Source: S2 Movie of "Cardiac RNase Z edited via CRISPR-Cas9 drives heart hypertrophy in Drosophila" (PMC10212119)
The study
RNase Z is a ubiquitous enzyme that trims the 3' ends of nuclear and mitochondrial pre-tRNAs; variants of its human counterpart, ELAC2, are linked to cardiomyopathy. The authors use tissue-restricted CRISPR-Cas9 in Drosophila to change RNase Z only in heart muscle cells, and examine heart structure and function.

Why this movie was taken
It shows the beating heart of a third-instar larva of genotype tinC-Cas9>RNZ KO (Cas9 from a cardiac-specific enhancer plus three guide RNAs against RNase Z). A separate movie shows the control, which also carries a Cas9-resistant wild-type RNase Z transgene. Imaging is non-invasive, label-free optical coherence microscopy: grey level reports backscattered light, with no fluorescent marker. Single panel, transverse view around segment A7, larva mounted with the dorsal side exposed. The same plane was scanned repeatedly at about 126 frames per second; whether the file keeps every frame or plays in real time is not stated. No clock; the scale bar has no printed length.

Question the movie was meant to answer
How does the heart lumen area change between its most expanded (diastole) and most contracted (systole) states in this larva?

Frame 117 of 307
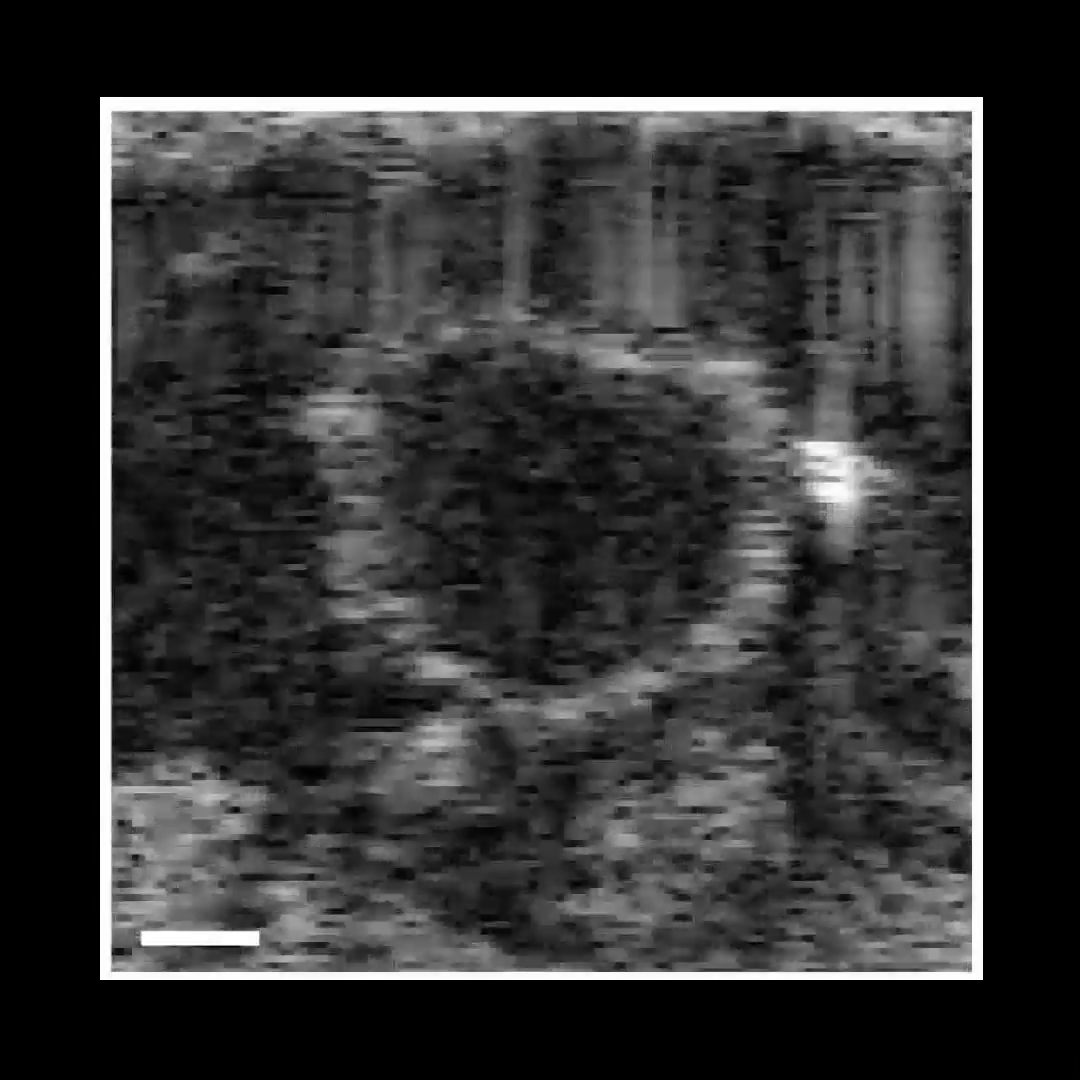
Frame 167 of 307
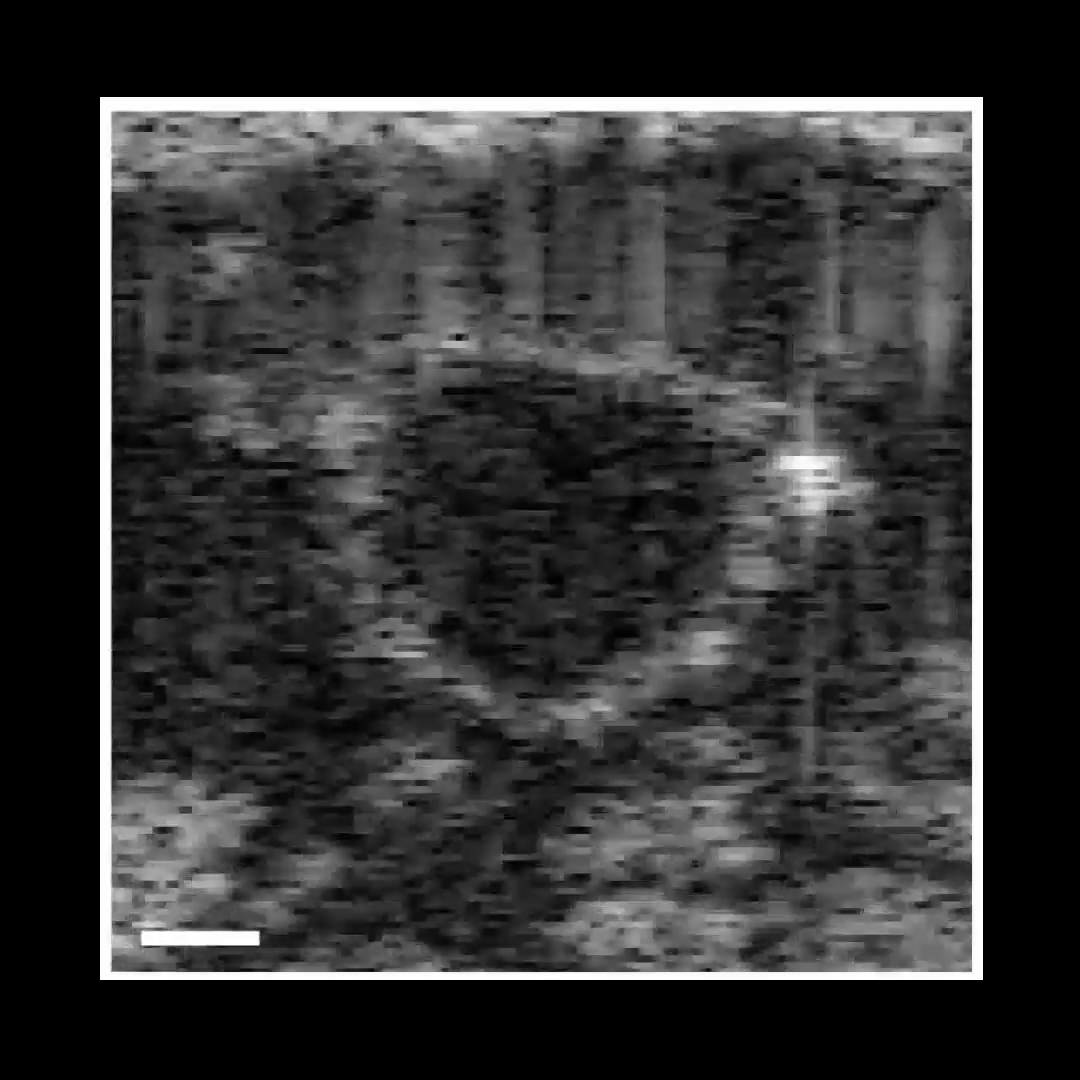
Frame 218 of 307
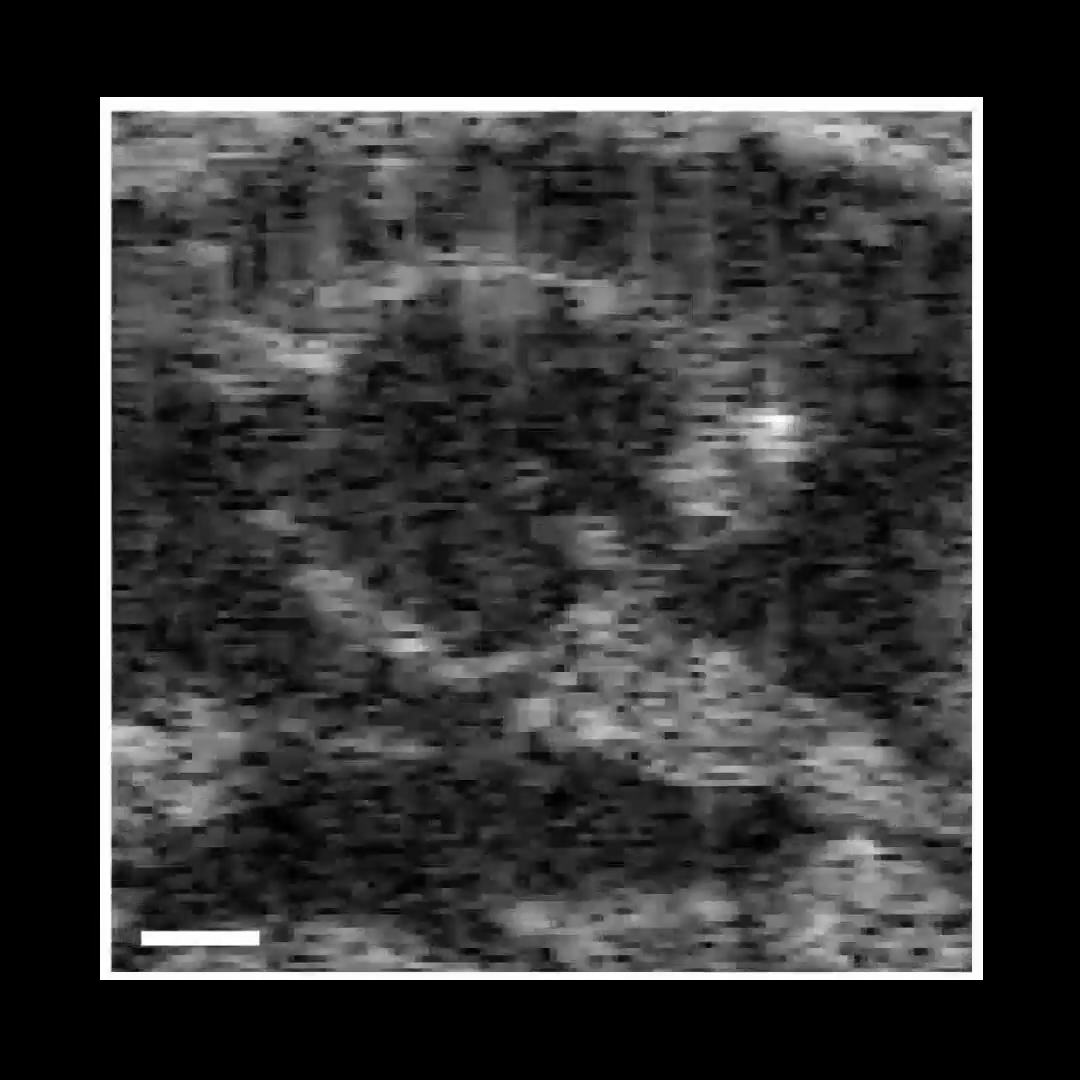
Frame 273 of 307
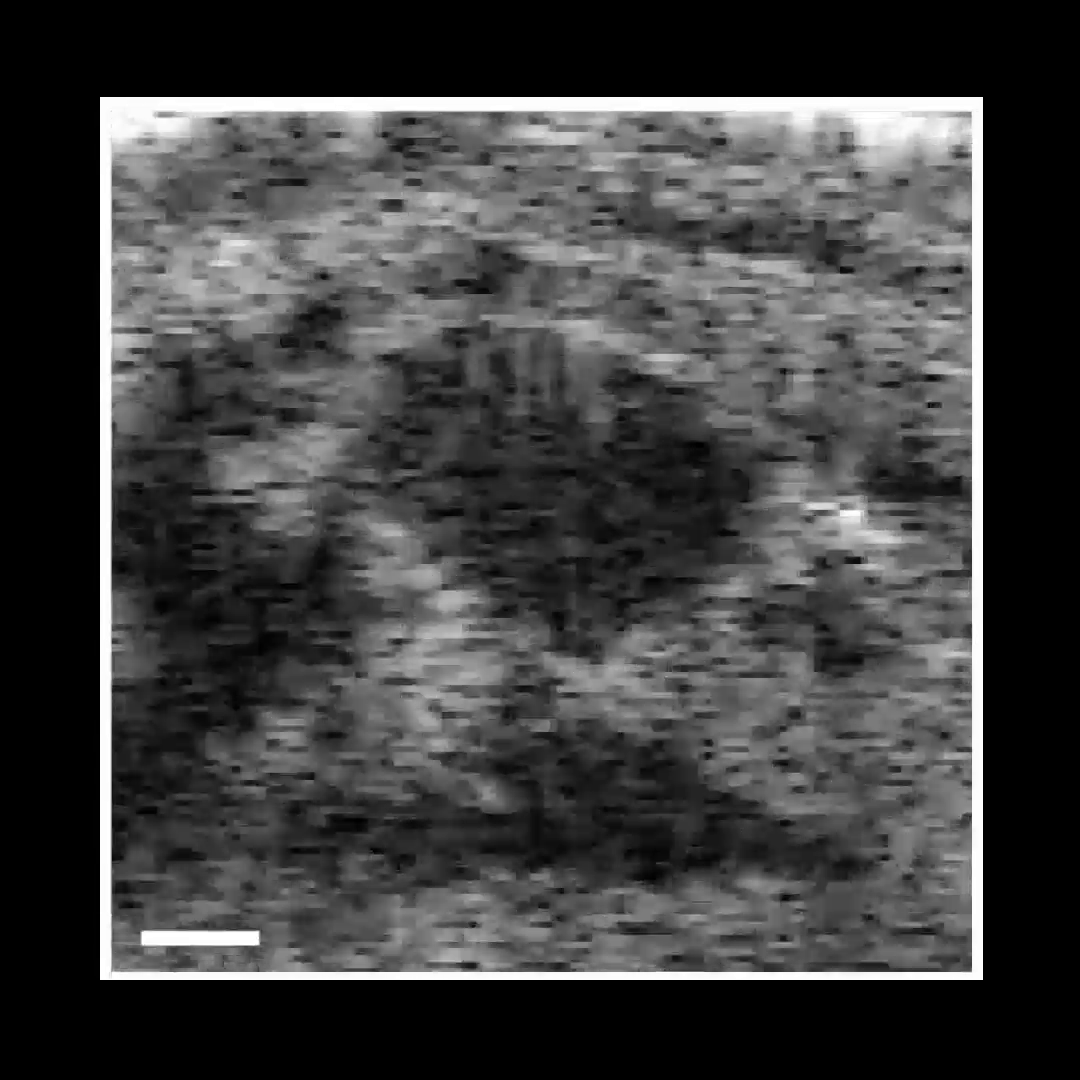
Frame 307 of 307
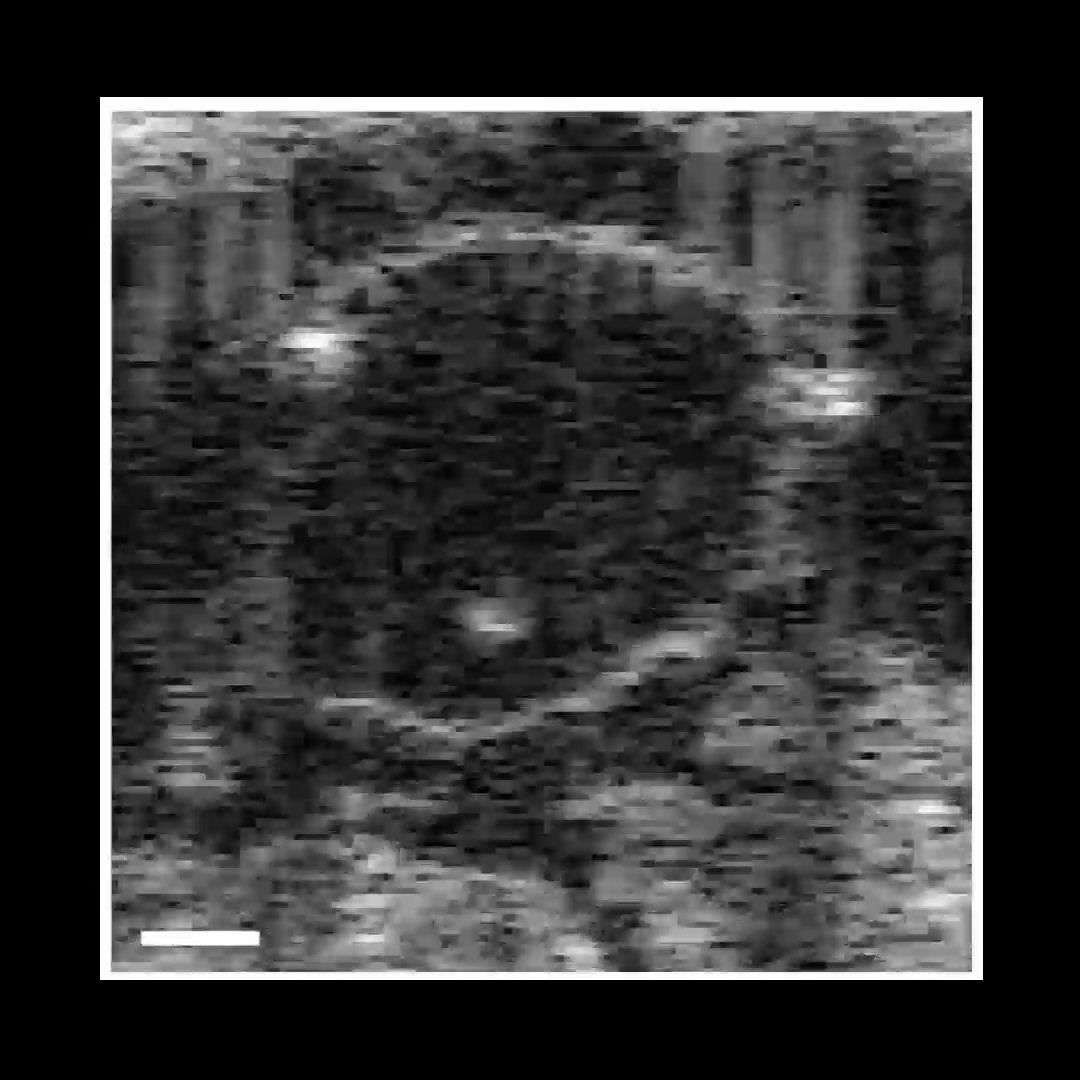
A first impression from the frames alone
A deep squeeze seems to persist after the chamber reopens to near its original size. Seen: at frame 298 the cardiomyocytes form a thick ring around a lumen clearly smaller than in the early squeezes (14, 62, 140). By 307 the chamber is wide again, with a layout much like the start: a scattering body at each dorsolateral corner and a thin ventral rim. The notes put this systole at about a fifth of the following diastole, against about 44% earlier. Inference: if the plane is nearly the original one, these RNase Z-targeted cells can shorten far more than they did in the stable stretch. The shallow early squeeze would then be partly a working state (load, rate, filling time, calcium store) rather than a fixed contractile limit, which matters for reading the mutant-control comparison. The main alternative is that the heart has shifted lengthwise to a narrower or stronger segment. Only one such clear beat is recorded.

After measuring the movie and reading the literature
Deep heartbeats coincide with the larva moving
In one mutant fly larva the heart slice shrank to about half its area in 15 of 15 beats while the animal was still and to about a fifth to a third in 6 of 6 beats after its tissues shifted, so the deeper squeeze cannot be credited to stronger muscle, although one part of the movement test does not show that the slice changed.

What cannot be settled comes first: this movie is one slice, so position along the heart cannot be measured, and one of the tests of whether the slice changed came out mixed.

The change in area is real in this larva. With the lumen traced in every frame, 15 of 15 beats in the quiet stretch left 41-56% of the preceding diastolic area, and 6 of 6 beats after frame 206 left 19-31%. There are six deep beats rather than one, but all belong to one movement episode. The last squeeze is smallest at 299-300. The wall is not thicker than in earlier systoles.

The proposed meaning, that the RNase Z-targeted cells can shorten far more than in the quiet stretch, needs the same piece of heart in both stretches. I compared the surroundings with the heart masked out. Early systoles at least 100 frames apart match each other (0.60-0.74; ventral tissue 0.63-0.82), whereas 5 of 5 tested deep systoles do not (0.30-0.39; ventral 0.13-0.40). The final open frame also fails, while frame 199 passes. New sloping bands are seen around the heart.

Against this, the dorsal body wall at systoles 221 and 300 looks no more different than it does between early beats (0.64 and 0.62 against 0.56-0.72); it is clearly altered only at 268 and 284, and moderately at 307. Dorsal drift in the quiet stretch left the ratio unchanged. Corner bodies are equally spaced early and at the end. So a simple lengthwise shift of the whole body is not shown. Internal organs may have slid, tilted or deformed, or load may have changed.

Real extra shortening remains possible (about 20%). Diastole was smaller before all six deep beats, which does not favour greater filling, and neither diastolic size nor cycle length predicted depth in the quiet stretch. But all six deep beats also had longer cycles, so rate, load and geometry are confounded. Two earlier arguments, wall cross-section and the gap to the bright body, failed re-checking and are withdrawn.

Neither other movie settles it. The control larva nearly empties before moving; an adult control shows no step in systolic area over 36 beats.

The source paper averages 30 best-visible beats per larva and plots one value each; it does not report this. A dataset paper on such recordings already warns about larval movement and location. The result is cautionary: one larva gave about 52% and then 69-81%. Volumetric recording through a movement would decide.

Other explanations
(a) The same muscle truly shortens more because load, pressure or position changed in the movement: about 20%. For: dorsal wall at 221 and 300 within early range; corner spacing unchanged; movement could change pressure. Against: ventral surroundings differ in 5 of 5 tested deep systoles; diastole was smaller, not larger, before 6 of 6, which does not favour filling-driven strength; within 15 quiet beats diastolic size did not predict the ratio (r = 0.07). (b) Rate alone: about 4%. For: 6 of 6 deep beats end 15-16 frame cycles, 0 of 14 early cycles are that long. Against: within the quiet stretch longer cycles did not give deeper beats (r = 0.27, n = 14, wrong sign, narrow range). Rate, plane and load change together, so the movie cannot separate them. (c) Systole and diastole of one beat coming from different levels: part of the best explanation; less likely for 300-307. (d) Tracing or display error: about 3%; seen by eye and by two tracing methods. (e) Splice: about 1%, none found.

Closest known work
Nearest: PMC10710430 (opened at passages), same kind of OCM recording of taped larvae at A7. It says the largest area of the heart is recorded, that its segmentation model may be less accurate in other regions, and that larval movement may obscure the heart. Same: movement and location are known recording hazards. Left as new: only the size of the area-ratio change in one larva; no new biology. PMC4565115 (opened): lumen is broader in A5-A8 and recording is fixed at A7 for consistent measurement; no along-tube contraction profile found in the passages read. PMC9515499 (opened): adult fly hearts under hypotonic stretch, no significant change in control fractional shortening; different stage and stimulus. PMC7324573 (opened): optical pacing with OCM; no rate-against-squeeze result in the passages read.

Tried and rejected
Withdrawn: that the late ring contains less wall. Cross-section at 300 is 2,560 px, below 15 early systoles (2,895-3,869), but 2,932 at 299 is within range, 252-284 are larger (4,141-4,492), and early diastoles (4,127-6,630) show the measure is not conserved. Withdrawn: the wider gap between right bright body and lumen (36 px at 300, 7-26 early), because a smaller lumen widens it by itself. Downgraded: unmasked whole-field match (0.31 at 300), because the smaller heart lowers it; replaced by the masked test. Corrected: diastole was smaller before six of six deep beats, not five. Control tracing failed where the lumen collapses; S3 traces are approximate. Left corner-body detection was erratic in systole. Searches for along-tube, rate or movement effects found no direct match.

